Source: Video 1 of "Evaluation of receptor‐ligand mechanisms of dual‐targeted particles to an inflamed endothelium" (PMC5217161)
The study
The authors coat 500-nm fluorescent polystyrene spheres with controlled amounts of sialyl Lewis A, anti-ICAM1 or both, and test how they interact with inflamed vessel walls in cultured human endothelium and in living mice.

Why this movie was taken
If Video 1, it is the control, with particles carrying an isotype-control IgG instead of a targeting ligand. Mesentery of an anaesthetised C57BL/6 female mouse, 3-4 weeks old, is exteriorised and treated topically with TNF-α; particles are injected by tail vein catheter 3 min later and imaged for up to 5 min. Green is the fluorescence channel that reports the particles. Intravital microscopy, 25x oil objective; recording is stated as every 10 ms, but the movie's playback timing is not given. Studied veins are 100-200 µm wide. No scale bar or clock.

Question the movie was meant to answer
How do the injected particles behave in and along the vessels of the TNF-α-treated mesentery?

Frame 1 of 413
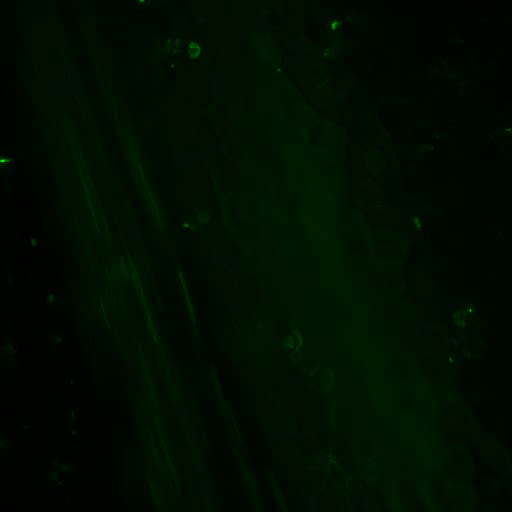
The mesentery is a thin, transparent membrane carrying paired arterioles and venules, so blood flow can be watched in place. In inflamed venules, endothelium displays P- and E-selectin, which catch and slow passing leukocytes through sialyl Lewis A/X-type sugars, and ICAM-1, which holds them firmly through integrins. The study's particles borrow these two steps. The file's place in the series suggests Supplemental Video 2, particles bearing sialyl Lewis A alone, more than the IgG control, but nothing in the frame settles this. Either way the spheres lack anti-ICAM1, so firm arrest through ICAM-1 is not expected. TNF-α has had only minutes to act, too short for much newly made E-selectin or ICAM-1; early selectin would probably be stored P-selectin, which surgical exposure releases quickly in cremaster venules (PMC4396399).

Blood already appears to carry particles: thin streaks lie parallel to the axis of one vessel, as expected if spheres travel far during a single exposure, although one frame cannot exclude fluorescent fibres along the wall. The broad neighbouring band glows diffusely without resolved spheres; it may be the companion vessel, with particles out of focus or blurred by flow. The compact spots and ring-shaped bodies, many outside these bands, are probably autofluorescent or particle-laden tissue cells such as macrophages or mast cells. Adhesion cannot be judged until later frames show what stays put.

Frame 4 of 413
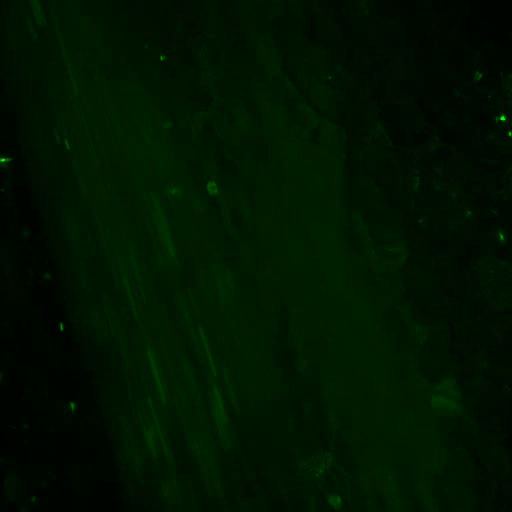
Blood is carrying particles rapidly through the streaked vessel. A different set of axis-aligned streaks appears in each frame, which fits spheres swept along during one exposure and argues against fixed fibres along the wall. No streak can be matched from frame to frame, so flow direction remains open. No sphere inside this vessel is seen to slow and stay at the wall, but four frames cannot exclude rare sticking.

The lumen's diffuse glow nearly doubles and the dark gaps shrink, perhaps because more of the injected bolus is arriving and out-of-focus spheres are adding haze. The broad neighbouring band brightens too, by about a third, without resolved flow, and the tissue outside also gains a little haze, so some of the rise is probably scattered or out-of-focus light.

My earlier reading of most spots and rings as resident tissue cells now looks wrong: they change place every frame while the vessel edges hold still. They are probably loose cells, debris or defocused particles drifting in the fluid over the mesentery. One bright spot beyond the vessel's outer edge stays fixed, but its position does not suggest adhesion to this vessel's endothelium.

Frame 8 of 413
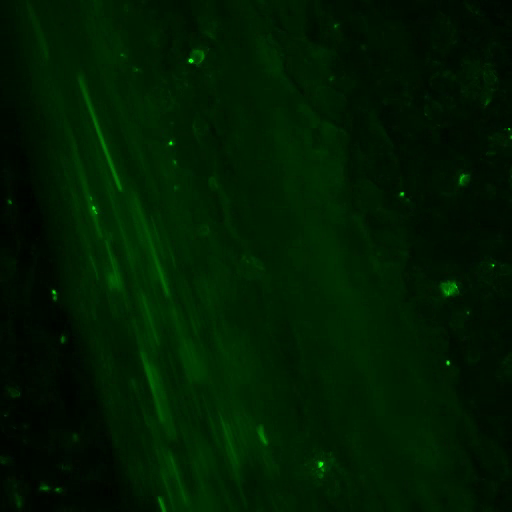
The bloodstream now carries more detectable particles: from frame to frame the streaks become more numerous and brighter, and the haze between them rises. The likely cause is more of the tail-vein bolus arriving. The haze also rises over the companion band and the tissue outside the vessels, so scattered light or a small focus shift contributes and the increase cannot be read as particle number alone. Streak length reports speed during one exposure, and several short streaks lie toward the outer wall while the longest run further inside, as expected where wall drag slows the blood.

No streak persists in place, so passage still dominates over capture. A compact axial cluster appears within the lumen only in the latest frame; it could be slow particles, a particle-bearing leukocyte or something lying above the vessel.

A granular body between the two bands holds its position and shows a bright spot in the last two frames, perhaps a resident phagocyte with particle-like material on it or overlying it. The fixed outer spot slides to the edge of the field as the tissue shifts and then drops out of view, so its loss does not show that it detached.

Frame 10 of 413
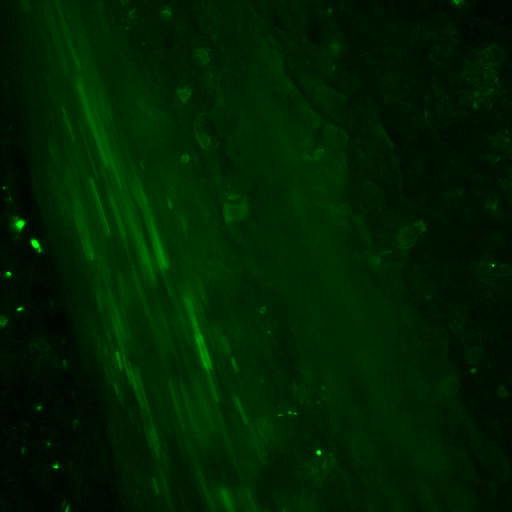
Blood keeps sweeping the particles through the streaked vessel without visible capture. The streak pattern is replaced in each frame, and the compact cluster in the lumen is gone one frame later, so whatever it was had not attached firmly. Streaks are no more plentiful at first, then crowd the lumen in the latest frame, so particles probably arrive unevenly, as an incompletely mixed bolus would, and the rise I described is not steady. Short streaks now appear toward both sides of the stream, with longer ones between. This supports slower flow near the walls, where a ligand-bearing particle would have the best chance to bind.

The granular body between the vessels stays put, but its bright spot vanishes and another appears at a different place on it. That weakens my suggestion of phagocytosed particles; the spots more likely drift across a resident cell, perhaps a mast cell or macrophage. One small spot in the tissue beyond the broad band does hold its position, but nothing shows that it is intravascular.

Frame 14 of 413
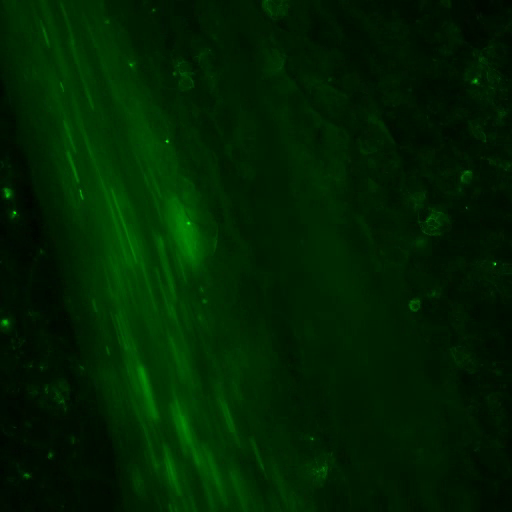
Flow still dominates over capture: blood carries a new set of particles through the streaked vessel in every frame, and no streak persists at either wall. Short streaks near the outer wall in the latest frame probably mark slower spheres close to the endothelium. The lumen's haze grows while the broad band dims slightly, so a rise in particle load is possible, though a focus shift could also contribute.

A large, soft glow with a compact spot appears at the vessel's inner edge only in the latest frame. It is probably a defocused cell or particle clump passing over or along the vessel, since one frame cannot show attachment. The bright bodies outside the outer wall are also replaced each frame, so they are not adherent particles.

By contrast, a textured body beyond the broad band holds its place over the last four frames, as the granular body between the vessels still does. Both are probably resident or settled cells, so stationary signal alone does not indicate endothelial binding.

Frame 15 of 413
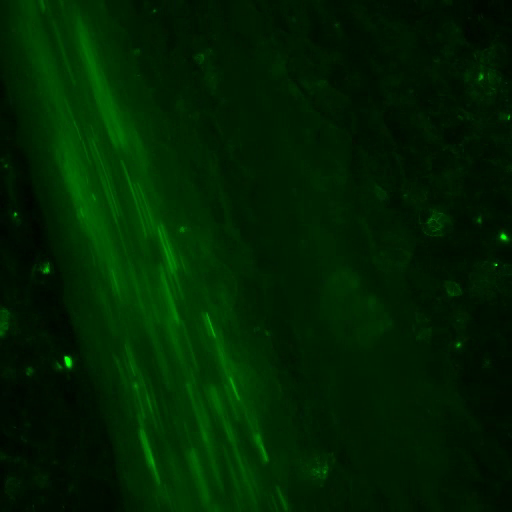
Blood still carries the particles past the endothelium without visible capture: every streak in the lumen has been replaced. Along the inner side of the stream, several short, sharp streaks now lie end to end on nearly one line. Separate spheres are probably following the same streamline in laminar flow, moving more slowly there than the spheres that leave longer streaks nearer the axis. Broad, soft streaks alongside narrow ones suggest that particles travel at several depths, not only in a layer beside the wall.

The large glow at the vessel's inner edge has disappeared, so it was passing and had not attached. A fuzzier spot lies nearby but is displaced across the flow axis, so it is not convincing as the same object arrested or rolling.

I overstated the turnover outside the outer wall: one small spot there holds its place, as do the two textured bodies and the small spot beyond the broad band. All lie outside the particle stream, so they do not demonstrate endothelial adhesion.

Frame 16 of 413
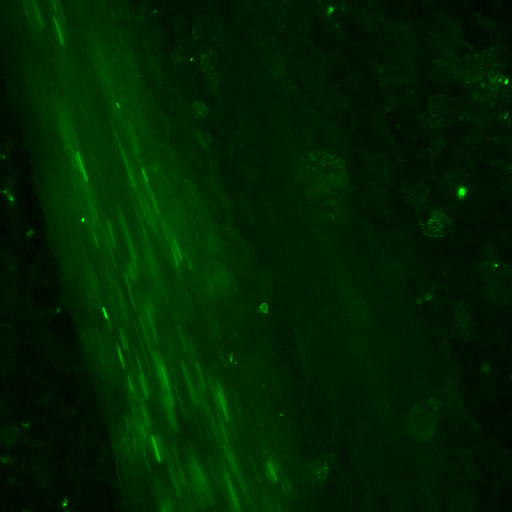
Flow still carries the particles past the endothelium: every streak in the lumen has been replaced. The row of short streaks that ran along the inner side has gone, and a similar staggered row of short, sharp streaks now lies toward the outer wall. This suggests slower spheres near that wall too, though none is shown binding.

One compact, unstreaked spot sits within the lumen near the outer wall, close to a fainter spot in the previous frame. It could be a briefly slowed or newly stopped sphere, or something drifting above the vessel; only persistence would indicate capture.

The small spot I called fixed outside the outer wall is no longer evident, while the two textured bodies and the small spot beyond the broad band remain. Sharp rings and granular bodies appear beyond the stream without motion blur, yet were absent one frame earlier. The gap between frames is therefore probably much longer than the exposure, so brief tethering or rolling could be missed.

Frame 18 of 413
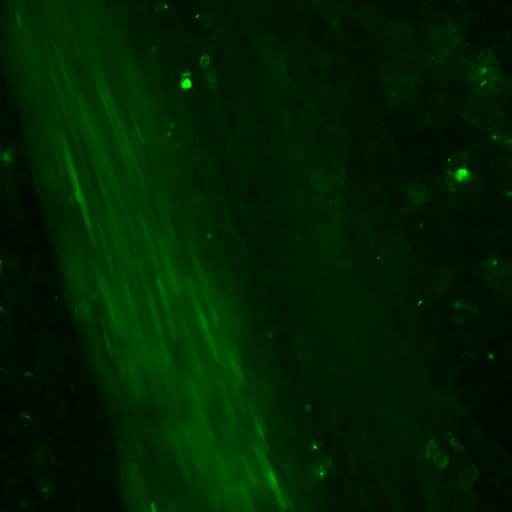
Blood still sweeps the particles past the endothelium, and the possible capture from the previous note did not last: the compact spot near the outer wall is gone one frame later. It was a transient contact at most, or something passing above the vessel.

The stream itself looks different. The short, sharp streaks toward the outer wall largely give way to longer, softer ones across the lumen, joined in the latest frame by some bright streaks near both sides. Spheres sampled now are probably moving faster, either because flow rose briefly, as venous flow does with breathing or vessel tone, or because the focus moved deeper, away from the slow layer at the wall. The softness favours some focus change, which would also make near-wall tethering harder to see.

The two textured bodies and the small spot beyond the broad band stay put. A ring-shaped body there holds for two frames and then vanishes, so short persistence alone does not show firm attachment.

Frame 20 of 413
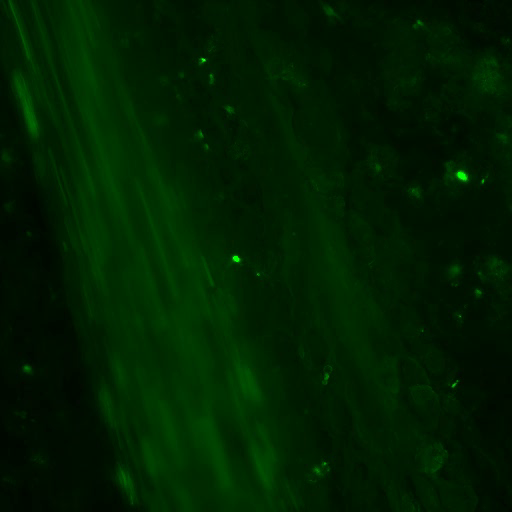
Blood still carries the particles past the endothelium without visible capture, and the load crossing the lumen is uneven. Broad, soft streaks crowd the stream and then give way to a dimmer lumen with a few narrow streaks. A diffuse patch at the inner edge lasts one frame. The broad streaks are probably defocused spheres or clumps well above or below the focal plane, although particle-bearing cells could look similar. Two lie close to the outer wall in the latest frame, but one frame cannot distinguish slow passage from tethering, and the same limit applies to a bright spot newly seen beside the inner wall.

The companion band gains a soft axial glow and large pale cell outlines appear along its far side, probably adipocytes or mesothelial cells. A focus shift could produce both, so I would not infer more particles there. Two small bodies between the vessels and a bright one beyond the band hold position for three frames. All lie outside the stream, so they probably mark resident or settled cells.

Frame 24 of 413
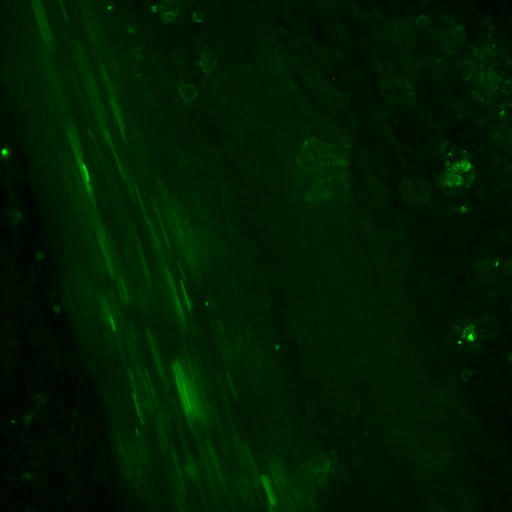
Blood still carries the particles past the endothelium without visible capture: no streak stays in place in this interval. The broad smears give way abruptly to narrower, discrete streaks while the lumen's haze falls. Nearby tissue cells sharpen and the pale cell outlines fade in the same step, so the focal plane probably moved, and I would not infer a drop in particle load.

The slow layer is sampled again. Short streaks line up along the outer side of the stream, and a close pair there is slightly kinked, perhaps because red cells jostle slow spheres sideways. A bright, broad glow near the inner side lies at nearly the same place for two frames, but the next glow is well inside the lumen, so lasting attachment is not shown.

The granular cells between the vessels and beyond the companion band, a ring-shaped cell near the inner wall and a spot outside the outer wall hold position over several frames. I probably overstated drifting debris earlier, since focus changes could explain much of that turnover.

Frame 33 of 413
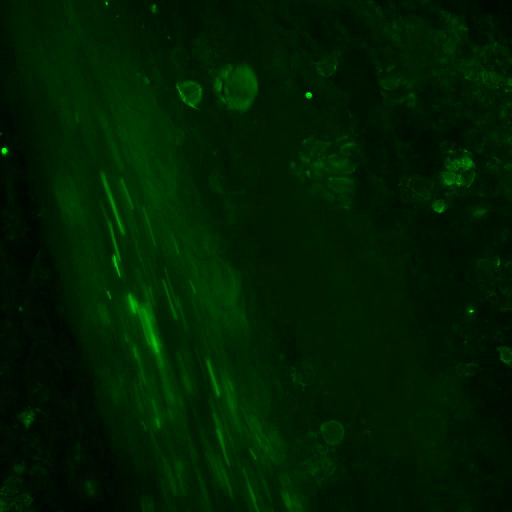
Blood continues to carry the particles past the endothelium without visible capture; a new set of streaks crosses the lumen in every sampled frame. The broad glow near the inner side is followed by a similar one slightly further along the vessel, then by nothing there. A slowly moving, particle-bearing leukocyte could do this, but both glows are elongated along the flow, so two separate passing clumps or groups of spheres are more likely. A pair of compact spots within the lumen also fails to persist. The brightest group of streaks now lies toward the outer side, and its fate is unknown.

One sharp spot does appear and hold for four sampled frames, but over the neighbouring tissue near the granular cell, outside the resolved stream. It probably settled there; binding inside the companion vessel cannot be confirmed. The granular cells and outer-wall spot stay put while ring-shaped bodies come and go, so I probably leaned too far toward focus as the explanation for that turnover.

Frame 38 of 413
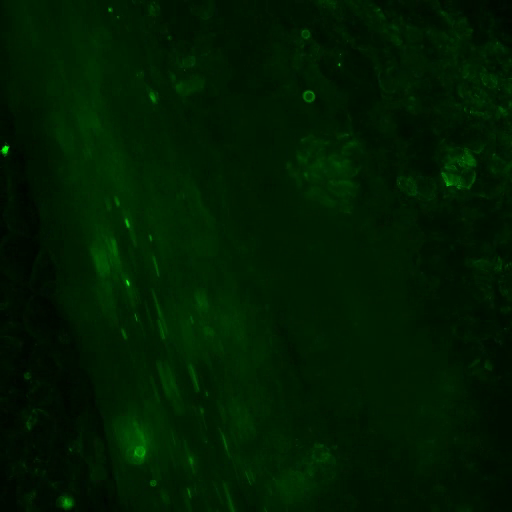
Blood still carries the particles past the endothelium without visible capture, but the sampled spheres now seem to travel more slowly. Streaks are replaced in every frame, become sparser and shorten, until several toward the outer side are nearly dots while longer ones remain nearer the axis. A brief fall in flow could do this, as could sampling more spheres in the slow layer near the wall.

The sphere-like spot that settled over the tissue helps separate these. It turns abruptly into a small ring at the same place, as a defocused bead would, then keeps much the same size while the streaks go on shortening. A focus shift therefore probably does not explain all of the slowing. It also means that some small rings I read as cells are probably defocused particles.

A bright compact body in the lumen lasts one frame, so it was not captured. A ring with a wide halo appears near the outer wall only in the latest frame; whether it is attached, or even inside the vessel, is unknown.

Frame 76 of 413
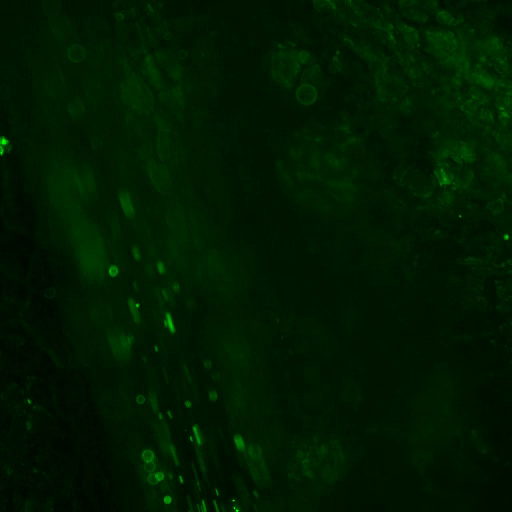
Some particles now stop or creep within the vessel while blood carries most of them past. By about frame 54 two sharp dots lie in the stream, one just behind the other, and keep their places to the end of the interval with streaks passing on both sides. They are probably two spheres held on the near or far wall, although the bond is unknown.

Near the outer wall, unstreaked rings and compact bodies recur over consecutive frames from about frame 62. Some shift by only a short distance per frame, unlike the streaks, which cover far more during one exposure. Particle clumps or particle-bearing cells creeping along the wall would do this. One ring has stayed almost in place since about frame 72; its ring form is probably defocus.

The slowing I described continues: the longest streaks shrink to about half their earlier length by frames 51-60 and are shortest near frames 69-74. The ring settled over the tissue enlarges, so the focal plane is also moving, perhaps into the slow layer near a wall. Slower flow there would lengthen contacts.

The lumen's haze falls while the tissue beyond the companion band brightens, so fluorescence is probably building up or being revealed outside the vessels.

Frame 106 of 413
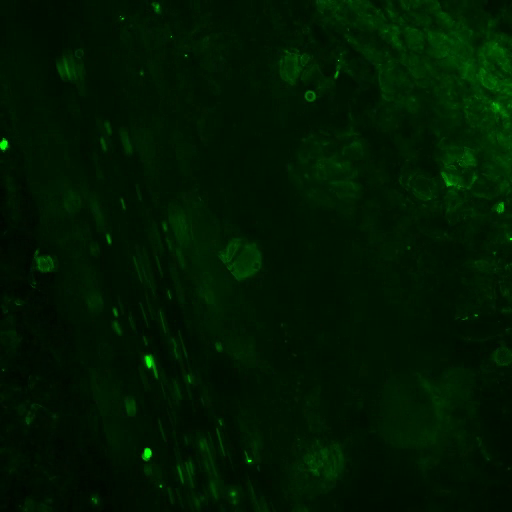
The vessel wall still lets most particles pass, but several contacts now last many frames. At the outer wall, slowly advancing bodies close on the ring already held there and merge with it in view by frame 80, leaving one compact body that then stays put. It was therefore probably assembled from arriving pieces, as a particle clump or particle-bearing leukocytes would be. It brightens as the ring settled over the tissue shrinks, so part of that change is refocusing. The luminal surface itself is not resolved.

The two dots in the stream also remain, and brighter bodies sometimes pause beside them. A tiny, sharp dot elsewhere in the stream holds until about frame 87 and is lost, as a sphere briefly stuck and released would be. Near the inner wall, a compact sphere moves slowly over frames 98-101 and then almost stops. The creeping bodies at both walls travel the same way, toward the end of the vessel where the settled tissue particle lies, so that is probably downstream. Slow movement followed by a pause resembles rolling, but no ligand or receptor is reported.

A cleft, faceted body appears beside the inner wall and remains, probably shed mesothelium or debris settling over the tissue. Streaks partly lengthen again while tissue fluorescence keeps rising.

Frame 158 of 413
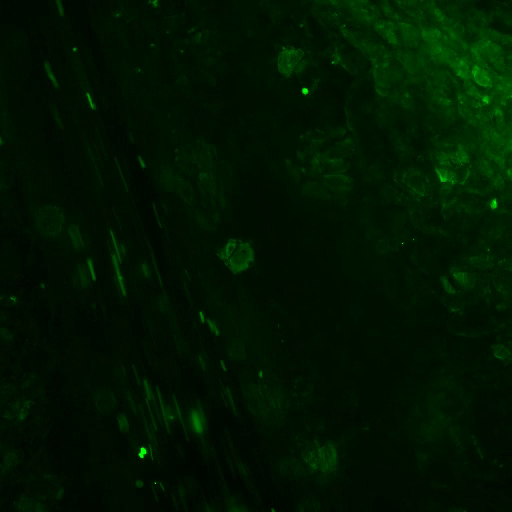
The endothelium still lets nearly all particles pass in the blood, while a few bodies remain held. The compact body at the outer wall stays put in every frame and shifts with the tissue, so it is tied to the mesentery and not drifting freely. It resolves into lobes, which fits a particle clump or a leukocyte carrying several spheres; attachment to the luminal endothelium remains unproven. A sharp dot beside it also holds throughout, probably one stuck sphere.

The sphere paused near the inner wall stays until about frame 111 and is then gone. Its contact lasted about ten frames, far longer than a passing collision, and was reversible. The two dots in the stream keep their site, joined at times by brighter bodies. They soften toward the end as the particle settled over the tissue comes into focus, so they lie at a different depth from it.

A faint round body also persists near the outer wall, probably a defocused cell or particle. Streaks are plentiful, thin out, then partly return, so delivery stays uneven and flow brisk. The lumen keeps darkening while the tissue beyond the companion band keeps brightening.

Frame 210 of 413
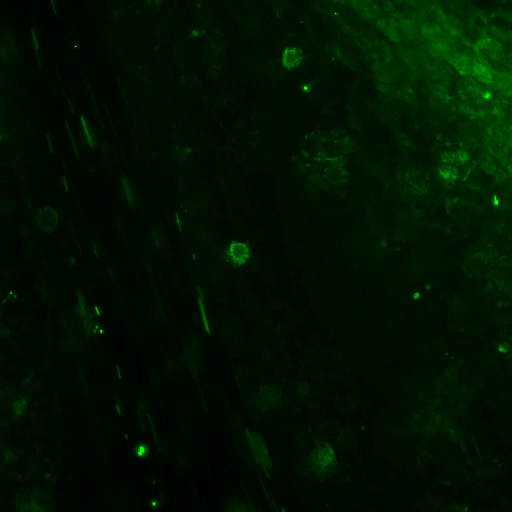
The endothelium still lets nearly all particles pass, but a tiny, sharp dot further along the vessel is also held. It lies within the outline of the stream, with streaks on both sides, stays through every sample and shifts with the settled particle and tissue cells, so I overlooked it in the last note. It sharpens together with the settled particle, so it may rest above the vessel and not on its wall.

The lobed body at the outer wall and the small dot beside it stay put. The two dots in the stream now appear as a soft glow at the same site, as expected while the focus sits on the tissue. A brighter compact body in mid-lumen lasts one sample and was not captured.

In the last frames a bright compact body enters along the outer wall and creeps in the presumed downstream direction toward the lobed body, moving only a few per cent of the vessel's width per frame while streaks rush past. A rolling leukocyte or a particle tethering at the wall would move this way. Several other unstreaked dots nearby are too brief to separate slow passage from tethering.

Streaks thin out, then partly return with some long ones. Fewer spheres probably reach this segment at times, through uneven delivery or clearance, while flow remains brisk.

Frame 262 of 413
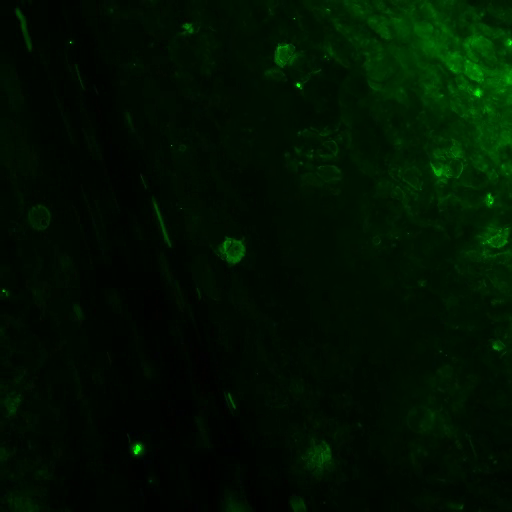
The endothelium still lets nearly all particles pass, and the count of held bodies has not risen. The creeping body at the outer wall advances until about frame 213, close to the small dot beside the lobed body, and is then gone, so its slow contact was reversible. Other dots near the outer side vanish by the next sample. The lobed body, the small dot beside it and the tiny dot further along the vessel remain, moving only with the tissue, and the pair in the stream persists as a defocused glow. Rare retention therefore survives flow, though most of these bodies cannot be placed on the luminal surface.

Particle delivery stays intermittent. Streaks are faint or few, partly return twice, then become sparse again, but the remaining long ones show that blood is still moving briskly. Dilution or clearance of the bolus may contribute. The tissue beyond the companion band, by contrast, has brightened smoothly to a near-plateau, which uneven delivery does not explain; leaked dye, taken-up particles or autofluorescence are possible.

The faint round body near the outer wall shows a thin rim, as either a cell or a defocused particle could. A faceted body appears beyond the companion band midway and stays, while its neighbours keep their focus. It was probably shed mesothelium or debris that settled there, not newly recruited leukocytes.

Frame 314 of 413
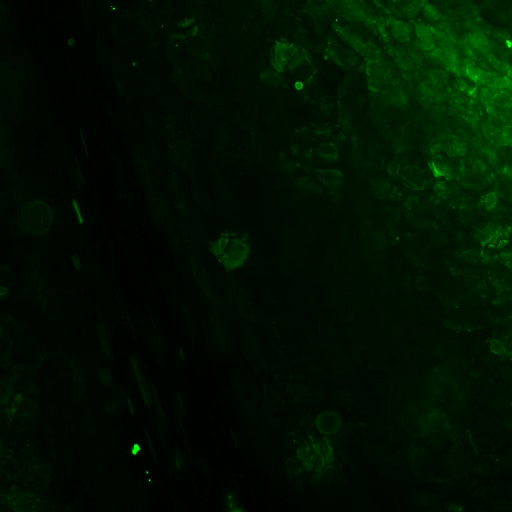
The endothelium still lets nearly all particles pass. A focus shift near frame 297 brings the held bodies back into view: the lobed body regains its lobes, the small dot beside it sharpens, and the soft glow toward the stream's inner side resolves again into two dots with a brighter mass behind them. Those dots lie where the pair was held earlier, so the same spheres have probably stayed through the sparse period. A second dot beside the small one appears only in the latest frame, so it may be passing or briefly held.

A bright compact body appears near the outer wall and another lies slightly further along in the next sample. Nothing links them in the frames between, so two separate passers are likelier than one rolling cell.

The same focus shift turns both the settled tissue particle and the dot further along the vessel into similar small rings. They probably lie at similar depth, so that dot may rest above the lumen, whereas the pair sharpens as they blur. The faint round body near the outer wall widens by a similar amount, so I now favour a defocused particle over a cell. A new ring appears over the tissue beyond the vessel, holds position and widens likewise, probably a settled particle.

Streaks remain sparse and intermittent.

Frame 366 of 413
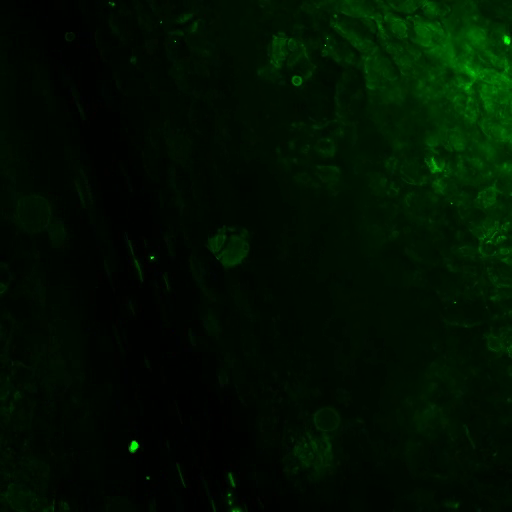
The endothelium still lets nearly all particles pass, while a brief focus change separates what lies at the stream's depth from what lies off it. Midway, the settled tissue particle sharpens to a dot while the streaks soften and the lobed body at the outer wall blurs. The focus then moves the other way: the two dots toward the stream's inner side become crisp, with streaks crisp soon after, while the dot beside the lobed body turns into a ring and the lobed body is briefly ring-shaped. The pair therefore lies at the depth of moving blood, on the near or far wall, and is the strongest evidence here for particles held inside the vessel. These are the spheres resolved in the previous note, not new arrivals. The lobed body lies between that depth and the settled particles, so its contact with the luminal wall is less certain.

The dot further along the vessel widens with the settled particle, again suggesting it rests off the stream. I misread the faceted body beside the inner wall as shed sheet-like mesothelium: it contracts to a compact granular body, probably a cell or debris usually seen defocused.

A mid-lumen dot appears twice at nearly one place but is absent between, and a bright compact body lasts one sample; neither shows lasting capture.

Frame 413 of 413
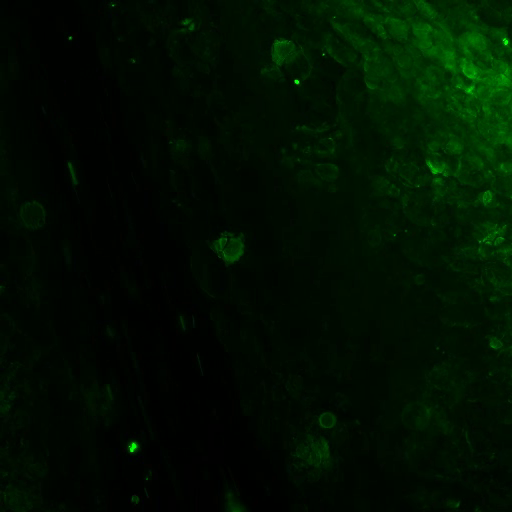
The endothelium still lets nearly all particles pass to the end of the movie, and the held population has not clearly grown. Sparse streaks are replaced in every sample, while several compact spots in the lumen, including one right beside the lobed body, each last one sample. They were slow passers or brief contacts. The dots toward the stream's inner side soften to a glow from about frame 370, just as the settled tissue particle and the dot further along the vessel sharpen. This is the same focus-linked change seen before, and the glow stays in place, so the pair has probably not been released.

The lobed body still resists displacement, and the small dot beside it stays sharp. The lobed body keeps its texture through this shift, so its depth remains intermediate and its attachment to the luminal wall unproven.

Brisk transit, occasional slow or pausing bodies and rare lasting retention fit particles with weak or no binding. Weak selectin contact through sialyl Lewis A would look like this, but so could nonspecific sticking or particle-bearing leukocytes rolling on their own ligands, so this movie does not identify the mechanism.

